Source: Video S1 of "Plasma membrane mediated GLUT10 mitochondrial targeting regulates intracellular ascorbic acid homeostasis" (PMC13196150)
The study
GLUT10 is a membrane transporter that carries dehydroascorbic acid, the oxidised form of vitamin C. The authors study where GLUT10 sits inside cells, how it moves between compartments, and whether oxidative stress affects this. They use cultured smooth muscle cells and 293T-derived cells.

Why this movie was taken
It is the first live-cell recording of tagged GLUT10 under stress. Live A10 cells (rat aortic smooth muscle line) co-express GLUT10/GFP (green) and Mito/dsRed, a mitochondrial marker made of a mitochondrial targeting sequence fused to dsRed (appears red in the frames). Cells were treated with 100 µM H2O2. It is a single merged confocal panel, one frame per hour for 6 h (7 frames; printed clock 0:00:00 to about 6:00:15). It is not stated whether the first frame was taken before or just after H2O2 was added. Scale bar 15 µm. The coloured 'Time' bar at bottom right belongs to the software display.

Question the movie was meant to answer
Does the distribution of GLUT10, and its overlap with the mitochondrial marker, change over 6 h of H2O2 treatment, and if so when and where?

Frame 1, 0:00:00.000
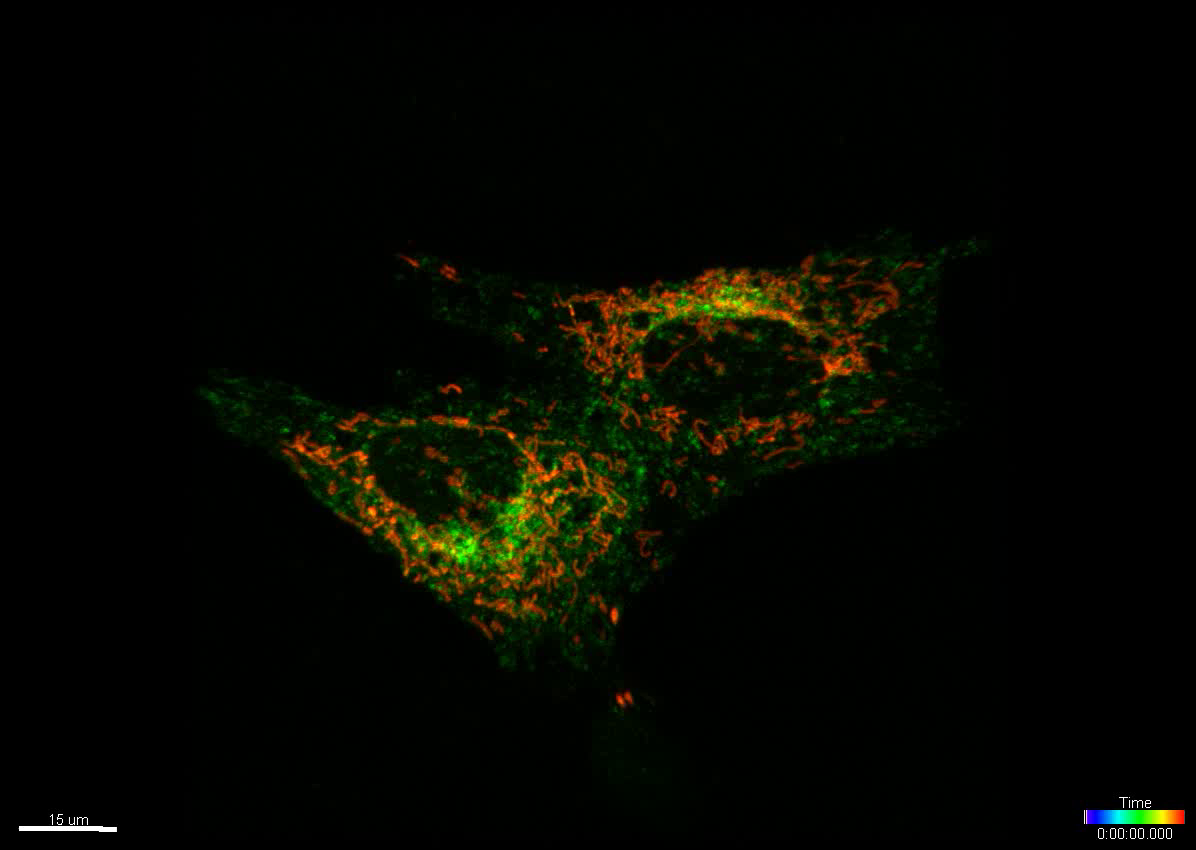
These two neighbouring aortic smooth muscle cells hold most of their GLUT10 outside the mitochondria, in a fine haze through the cytoplasm, a thin line around each nucleus and a compartment beside it. GLUT10 is a membrane protein made at the endoplasmic reticulum (ER), and the membrane it occupies decides which compartment receives dehydroascorbic acid. Once inside, that molecule can be reduced back to ascorbate, an antioxidant. H2O2 raises the oxidant load and tends to oxidise ascorbate, so the experiment asks whether stress redirects the transporter, in particular toward mitochondria, a major source of oxidants. Earlier reports conflict: some place GLUT10 on mitochondria, while in human fibroblasts it tracks an ER marker and is virtually absent from mitochondrial fractions (PMC5578206).

At this point GLUT10/GFP forms fine grains out to the cell edges, a faint nuclear rim and a dense patch against one side of each nucleus. The haze and rim fit ER and nuclear envelope. The patch could be dense perinuclear ER or Golgi, since no marker separates them. Mito/dsRed shows mitochondria as long, curved threads crowded around the nuclei, with a few short pieces in the periphery, so the network is not broadly fragmented. The two markers blend mainly in the crowded juxtanuclear zone, where stacked organelles could overlap without sharing a membrane. This serves as the starting reference, though H2O2 may already be present.

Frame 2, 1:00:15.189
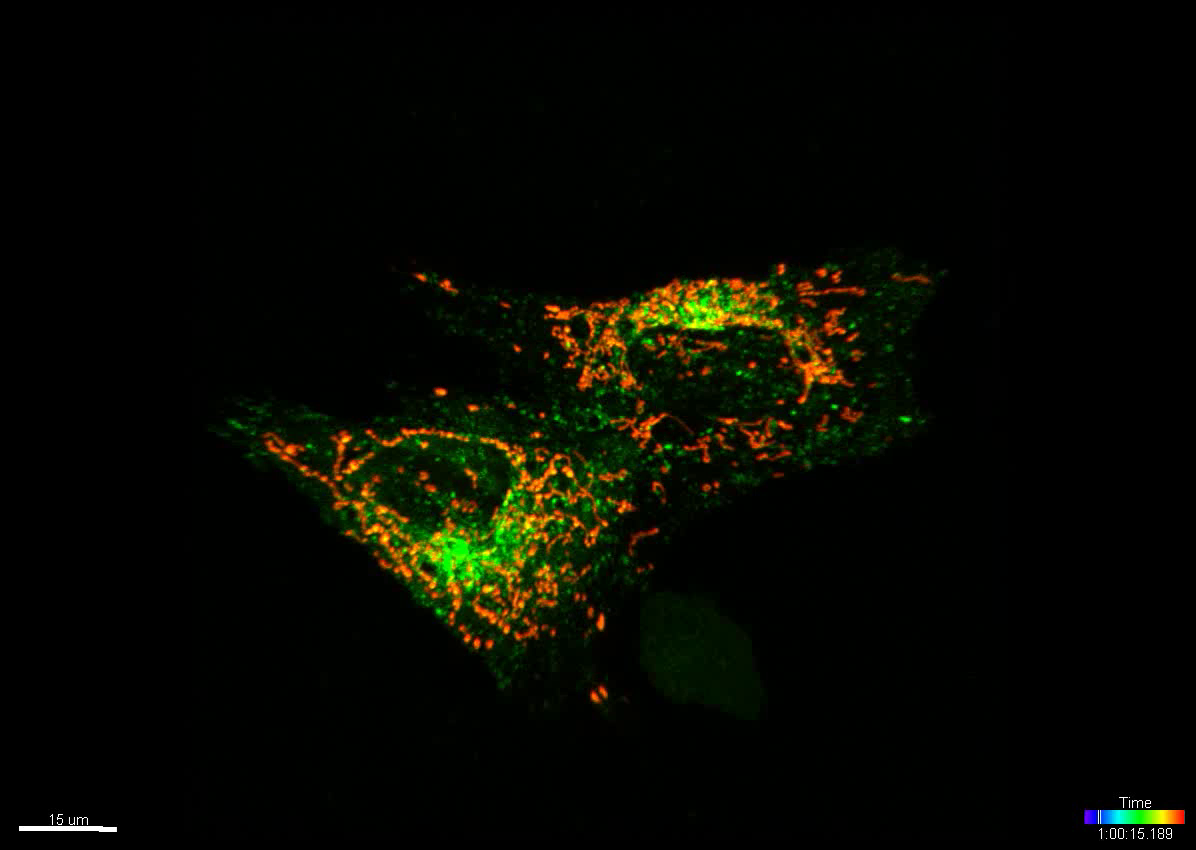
Within the first hour, the mitochondria begin to break up, an early stress-like response that accompanies a regrouping of GLUT10. In the lower cell, threads marked by Mito/dsRed become beaded, and rods and round bodies appear, especially toward the cell margin, but long threads still curve around its nucleus and through its flank. The upper cell's network opens into a looser, beaded mesh. H2O2 is known to cause fission-dependent fragmentation and loss of the fusion-active form of OPA1 (PMC6272060). The threads also look thicker, but they are brighter too, so true swelling is uncertain, and imaging stress cannot be excluded without an untreated control.

GLUT10 becomes more concentrated in the juxtanuclear patches, and the fine haze gives way to coarser puncta, while a thin rim still outlines the nuclei. Vesicles may be fusing or travelling inward along microtubules, though a small focus change could contribute. Mitochondria in both cells now show about as much GLUT10 as the cytoplasm beside them, slightly more than at the start. That is a small step toward overlap, and transfer to mitochondria is not established.

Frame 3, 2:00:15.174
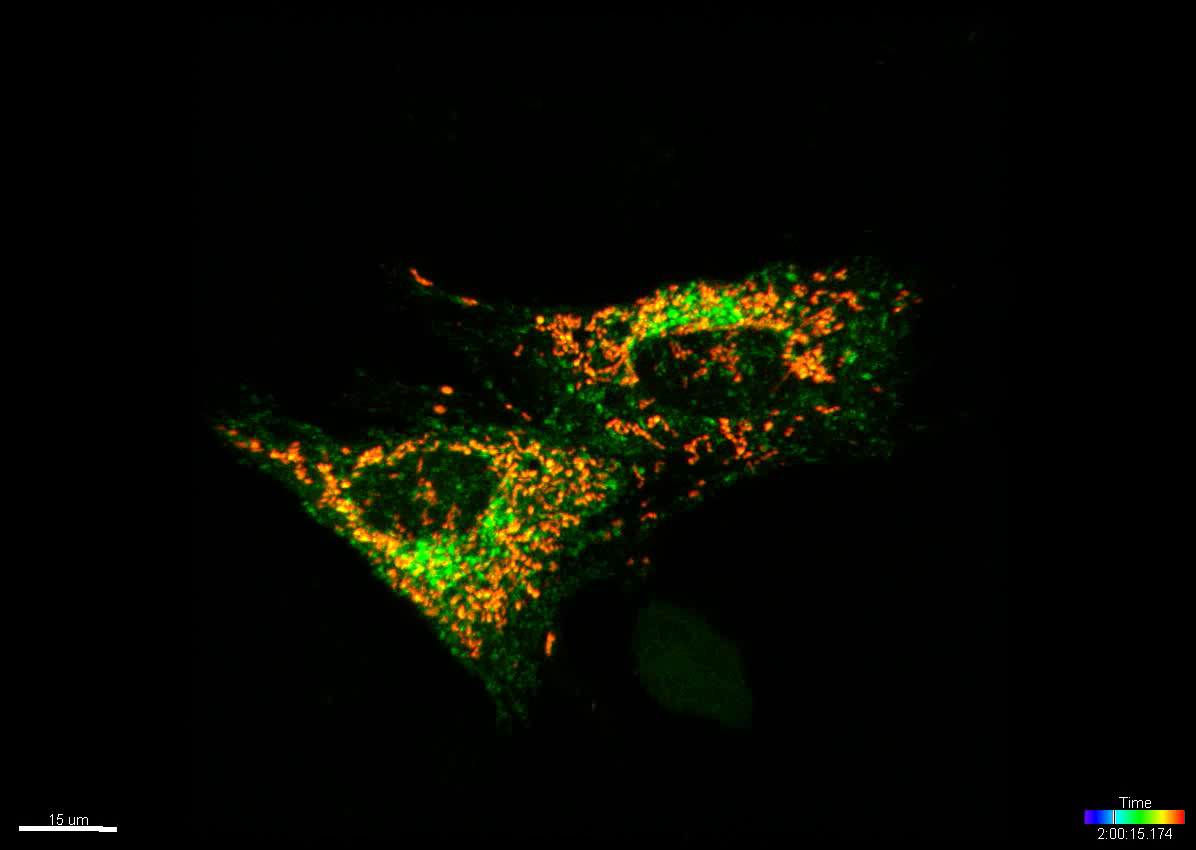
Mitochondrial fragmentation now spreads through most of the lower cell. The Mito/dsRed threads that still curved around its nucleus and through its flank an hour ago are now mostly short rods and grains. Fission outpacing fusion is the likely cause. The upper cell also loses threads but keeps some short, branched pieces.

GLUT10 brightens across both cells while its patches become less dominant. Many fragments carry more GLUT10/GFP, including some well away from the lower patch, but the cytoplasm beside them brightens almost as much, so the gain specific to mitochondria is small. Release of GLUT10 from the patch into ER or vesicles close to mitochondria would fit, as would docking on them, but no single transfer is resolved at hourly sampling. Outlying mitochondria remain GLUT10-poor.

The lower cell's flank also draws in, and the pair of mitochondria that had sat far out beyond its lower edge is gone, probably pulled back with a thin process. The upper cell's outer margin withdraws as well. Crowding in thicker cells could therefore raise the apparent overlap.

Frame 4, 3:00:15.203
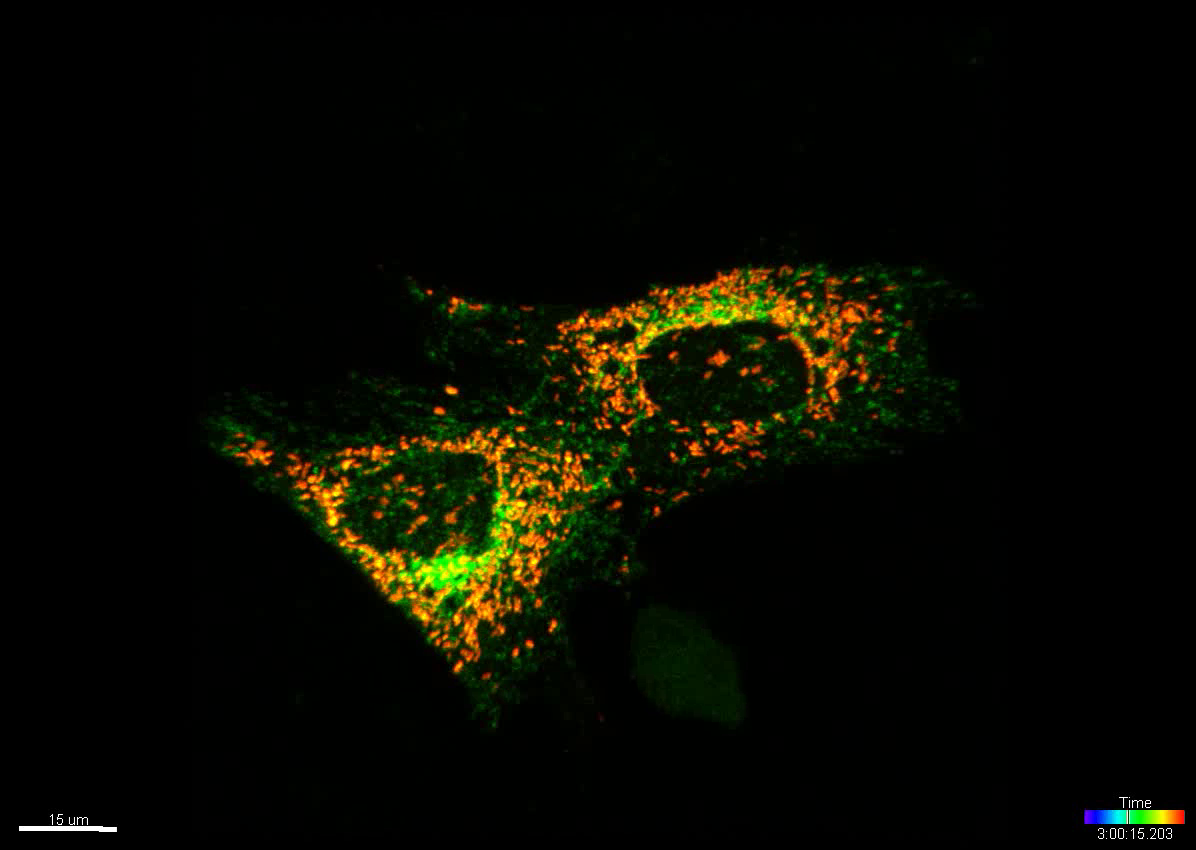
The upper cell's mitochondria now catch up with its neighbour's: the short branched pieces it kept an hour ago have mostly separated into rods and grains, including those over the nucleus. Fission is probably still outpacing fusion there, with the upper cell lagging. The fragments stay compact and mostly gathered around the nuclei rather than swelling, so division looks like the main process in this interval.

GLUT10 now stands out more on the mitochondria of both cells. The signal on the fragments holds fairly steady while GLUT10 in the cytoplasm between them falls, so overlap rises without a net gain on the mitochondria. Retention at mitochondria or at ER contacts while other GLUT10 disperses would fit, but packing could too. The patches behave differently. The upper cell's thins and blends with the mitochondria packed around it, whereas the lower cell's is compact and bright again beside the nucleus, so its loosening at 2 h probably was not a lasting exit of vesicles. GLUT10 puncta also reach farther at the upper cell's outer margin as it spreads again, and most of these lie apart from mitochondria.

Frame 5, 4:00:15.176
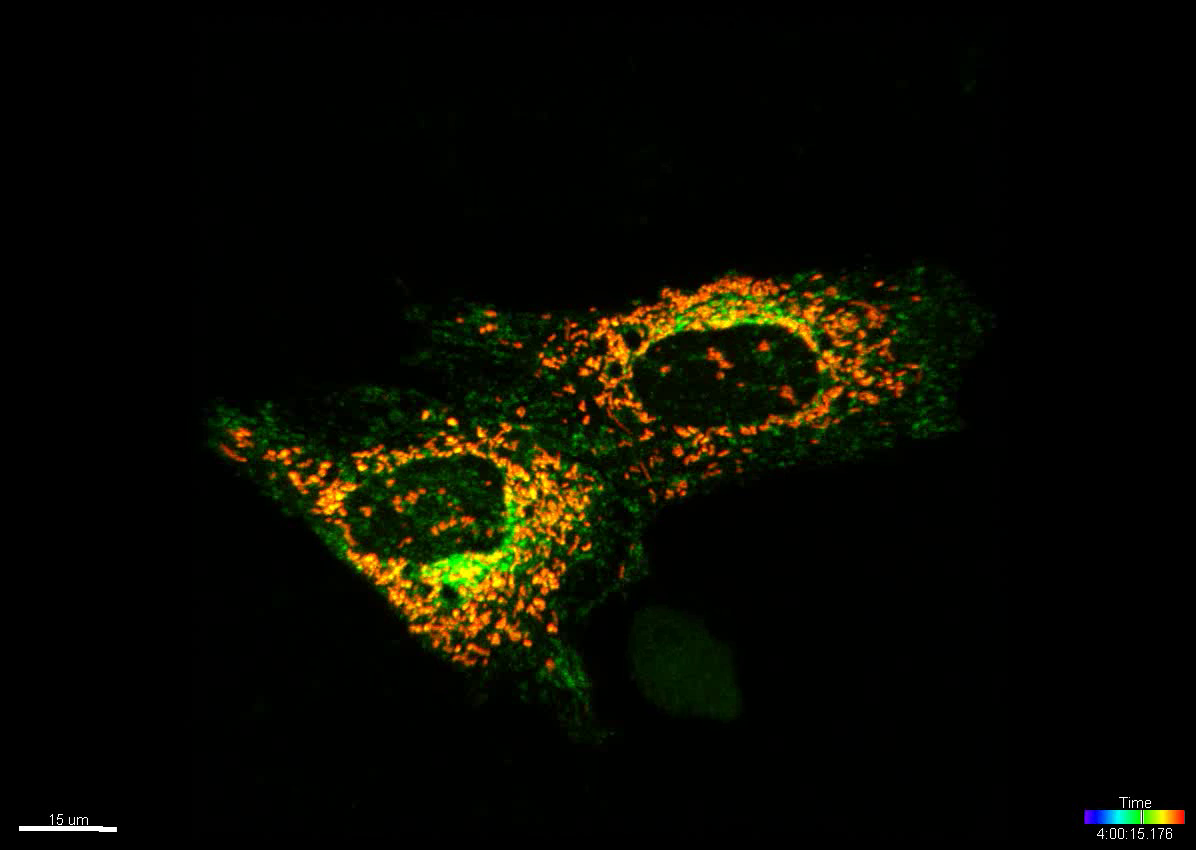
Fragmentation has largely levelled off, and fission and fusion may be closer to balance. Mito/dsRed still marks mainly short pieces, but many are plumper, curved or clumped into short chains, particularly in the lower cell and beside the upper nucleus. Swelling, clustering or partial refusion could each produce this. A few thin threads near where the cells meet show that breakup is incomplete.

GLUT10 has not moved wholesale to mitochondria. The lower cell keeps its bright juxtanuclear patch, now more intermixed with mitochondria, and a GLUT10 line still outlines both nuclei. The fragments flanking the nuclei stand out a little more against their surroundings, mainly because the cytoplasm around them has less GLUT10, not because they have gained it. Contact or retention could explain this, but so could crowding. Outlying mitochondria remain GLUT10-poor.

The cells are also remodelling their edges: the lower cell extends a new process at its lower end, and the upper cell's outer margin broadens. Both regions contain GLUT10 puncta but few mitochondria, so a sizeable non-mitochondrial pool persists, and these cells remain motile after four hours.

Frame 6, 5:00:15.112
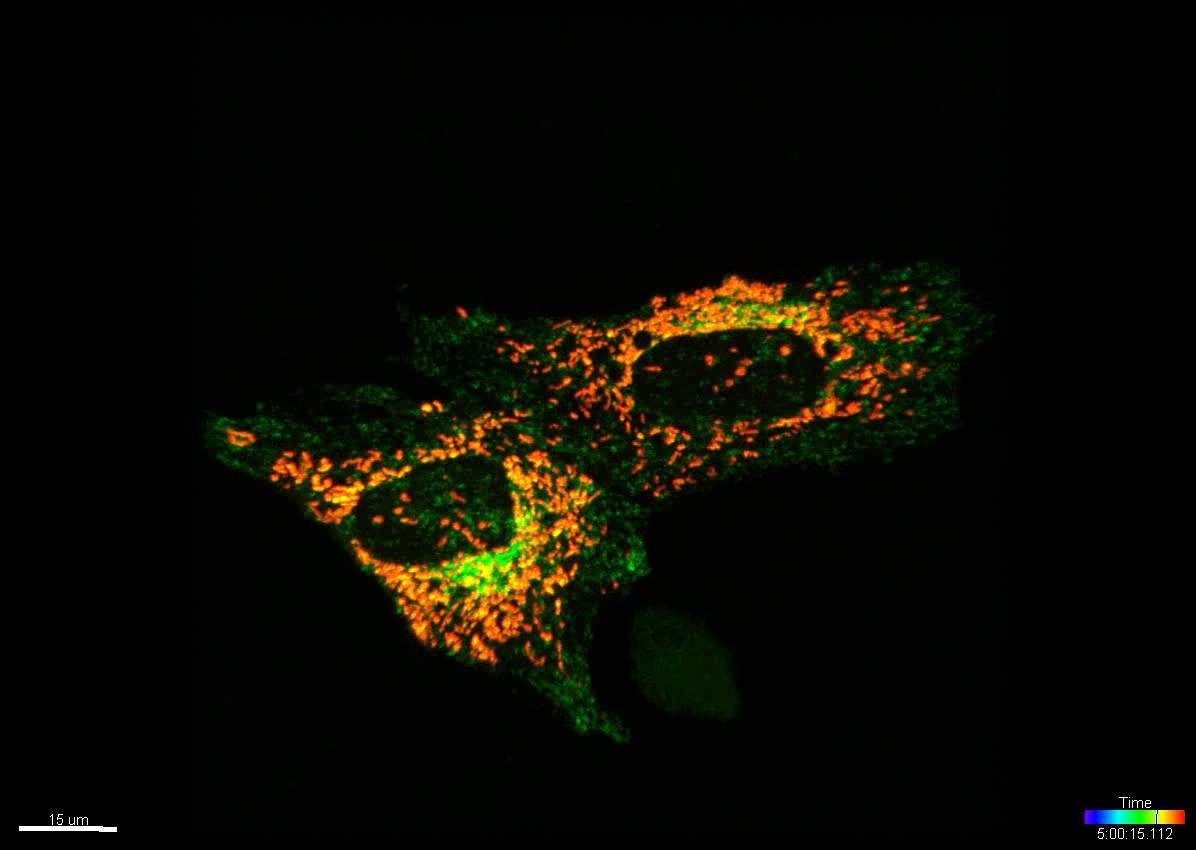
The mitochondria remain fragmented, but in the lower cell they now look like separate short rods more than the plump clumps of an hour ago, so that swelling or clustering was probably transient. Several longer rods below the lower nucleus line up toward the growing process, consistent with limited refusion or transport along microtubules. At this cell's opposite tip, Mito/dsRed outlines a small ring. Mitochondria can form rings under stress, though two curved rods meeting end to end could look the same.

GLUT10 does not build up further on mitochondria. In the lower cell its level on them relative to the adjacent cytoplasm is nearly unchanged. In a belt around the upper nucleus that ratio falls back, which weakens the case for steady, lasting transfer. Mito/dsRed has brightened in both cells, so a lower GLUT10-to-dsRed ratio alone would not show loss, but the comparison with neighbouring cytoplasm points the same way. The lower cell keeps its bright patch beside the nucleus, with mitochondria still interwoven at its edge.

The lower process lengthens slightly and the flank beside it fills with GLUT10 puncta, largely apart from mitochondria, so the non-mitochondrial pool persists.

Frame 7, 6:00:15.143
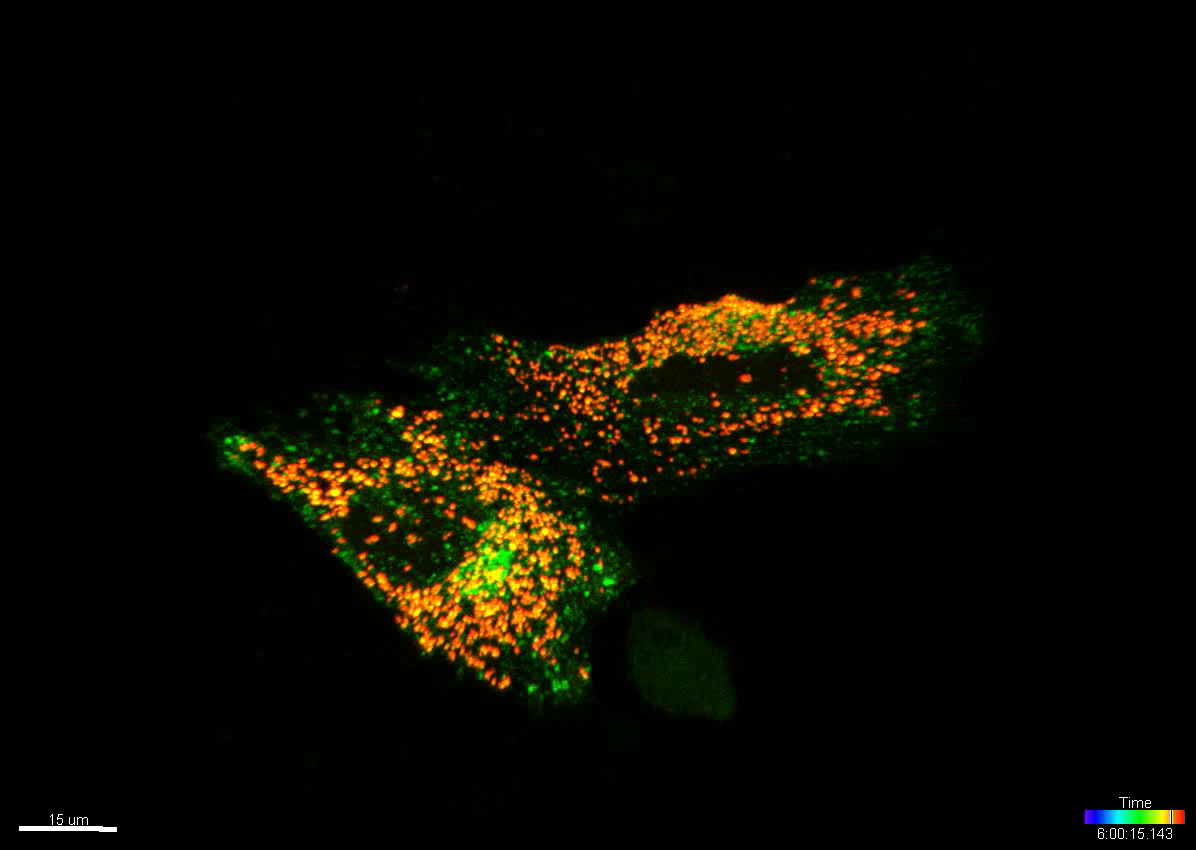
The mitochondria round up abruptly in both cells: nearly all the rods marked by Mito/dsRed, including those aligned toward the lower process, are now separate spheres or short ovals, and the pieces become more numerous. Renewed fission with little fusion, for example through OPA1 cleavage, could produce this. The bodies are no wider than the earlier rods, so the change looks more like division and rounding than swelling. Membrane potential is not reported here: H2O2-rounded mitochondria were hyperpolarised in neuroglioma cells (PMC5320486), whereas H2O2 lowered the potential in cardiomyoblasts (PMC6272060). The marker stays inside discrete bodies, arguing against widespread rupture.

Both cells also contract: the lower process retracts and the upper nuclear profile narrows. The GLUT10 line around the nuclei is lost as well, so a focus shift may contribute to the nuclear change. Declining health is possible.

GLUT10 gathers into fewer, brighter puncta at the lower cell's flank and retracted process, as fusing or stalled endosomes would. Its juxtanuclear patch persists but looks less continuous. Many of the lower cell's spheres stand out slightly more for GLUT10 than its rods did, consistent with contact or transfer, but crowding has risen too. The upper cell shows no such gain, and its outlying mitochondria remain GLUT10-poor, so six hours brings at most partial, local overlap.

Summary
GLUT10 is made at the ER, and its location decides which compartment receives dehydroascorbic acid. At 0 h, these two smooth muscle cells hold GLUT10 in a fine cytoplasmic haze, a faint nuclear rim and a juxtanuclear patch. The haze and rim fit ER and nuclear envelope; the patch could be ER or Golgi. Mitochondria are mostly threads. They bead and begin to shorten by 1 h. By 2 h the lower cell's network is largely broken up, and the upper cell follows by 3 h, probably because fission outpaces fusion. From 3 to 5 h the pieces remain short, with transient clumping at 4 h and some longer rods at 5 h. Between 5 and 6 h mitochondria in both cells round into more numerous, separate spheres, without clear swelling, and the lower process retracts.

GLUT10 changes less. Its patches concentrate at 1 h, loosen at 2 h, and re-form in the lower cell but thin in the upper. Mitochondria gradually stand out against the cytoplasm beside them, and puncta coarsen at 6 h. Most peripheral puncta stay separate from mitochondria. The strongest response is therefore mitochondrial remodelling, not wholesale GLUT10 relocation.

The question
The movie answers this partly. Overlap does rise, by a modest amount. In the lower cell, GLUT10 on mitochondria more than about 9 µm from the patch goes from roughly 0.9 times the adjacent cytoplasm at 0 h to about 1.2 times at 4 h and slightly more at 6 h. The upper cell's perinuclear mitochondria rise to about 1.3 times by 3 to 4 h, then fall back. After 2 h the rise comes mainly from GLUT10 declining between the mitochondria, not from more signal on them. Outlying mitochondria gain little that lasts. These ratios allow for signal in the GFP display that follows Mito/dsRed; without such a correction, brightening dsRed alone makes the merge look more mixed.

The movie does not establish transfer into mitochondrial membranes. ER contacts, fragmentation and crowding can also raise overlap, and hourly frames miss vesicle contacts. In the paper's companion recording of GLUT1/GFP with the same mitochondrial marker, GLUT1 shows no mitochondrial enrichment across seven frames, so such a rise is not seen with every tagged transporter; its treatment was not known here. Two cells, no untreated GLUT10 series and uncertain timing of H2O2 addition leave the cause open.

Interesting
1. Mitochondria in the two cells fragment about an hour apart but round up within the same hour (5 to 6 h). A shared late trigger, such as loss of fusion or imaging stress, could explain this. Rounding alone does not reveal membrane potential: H2O2-induced spheres were hyperpolarised in neuroglioma cells (PMC5320486), whereas H2O2 depolarised cardiomyoblasts (PMC6272060). I am confident of the rounding, not its cause. Test with TMRM, OPA1 blots and imaged, untreated controls.

2. GLUT10 puncta become fewer and brighter at the lower cell's flank and retracted process at 6 h. Endosomes may be fusing, or cargo may be stalling on its way to lysosomes. I am moderately sure of the coarsening and unsure of the identity. Test with Rab5, Rab7 and LAMP1 markers and faster imaging.

3. A faint third cell beside the lower cell shows diffuse signal in the GFP channel, without puncta or Mito/dsRed. At 0 h only a dim smear lies about 17 µm away; from 1 to 6 h the cell is sharply outlined, drifts only slightly, and shows a small darker round area from 4 h. It is probably an untransfected, autofluorescent cell that moved or settled in the first hour, perhaps rounded or dying. I am fairly unsure. Test with spectral imaging, a viability dye and transmitted light; if untransfected, it would help set the background for overlap measurements.

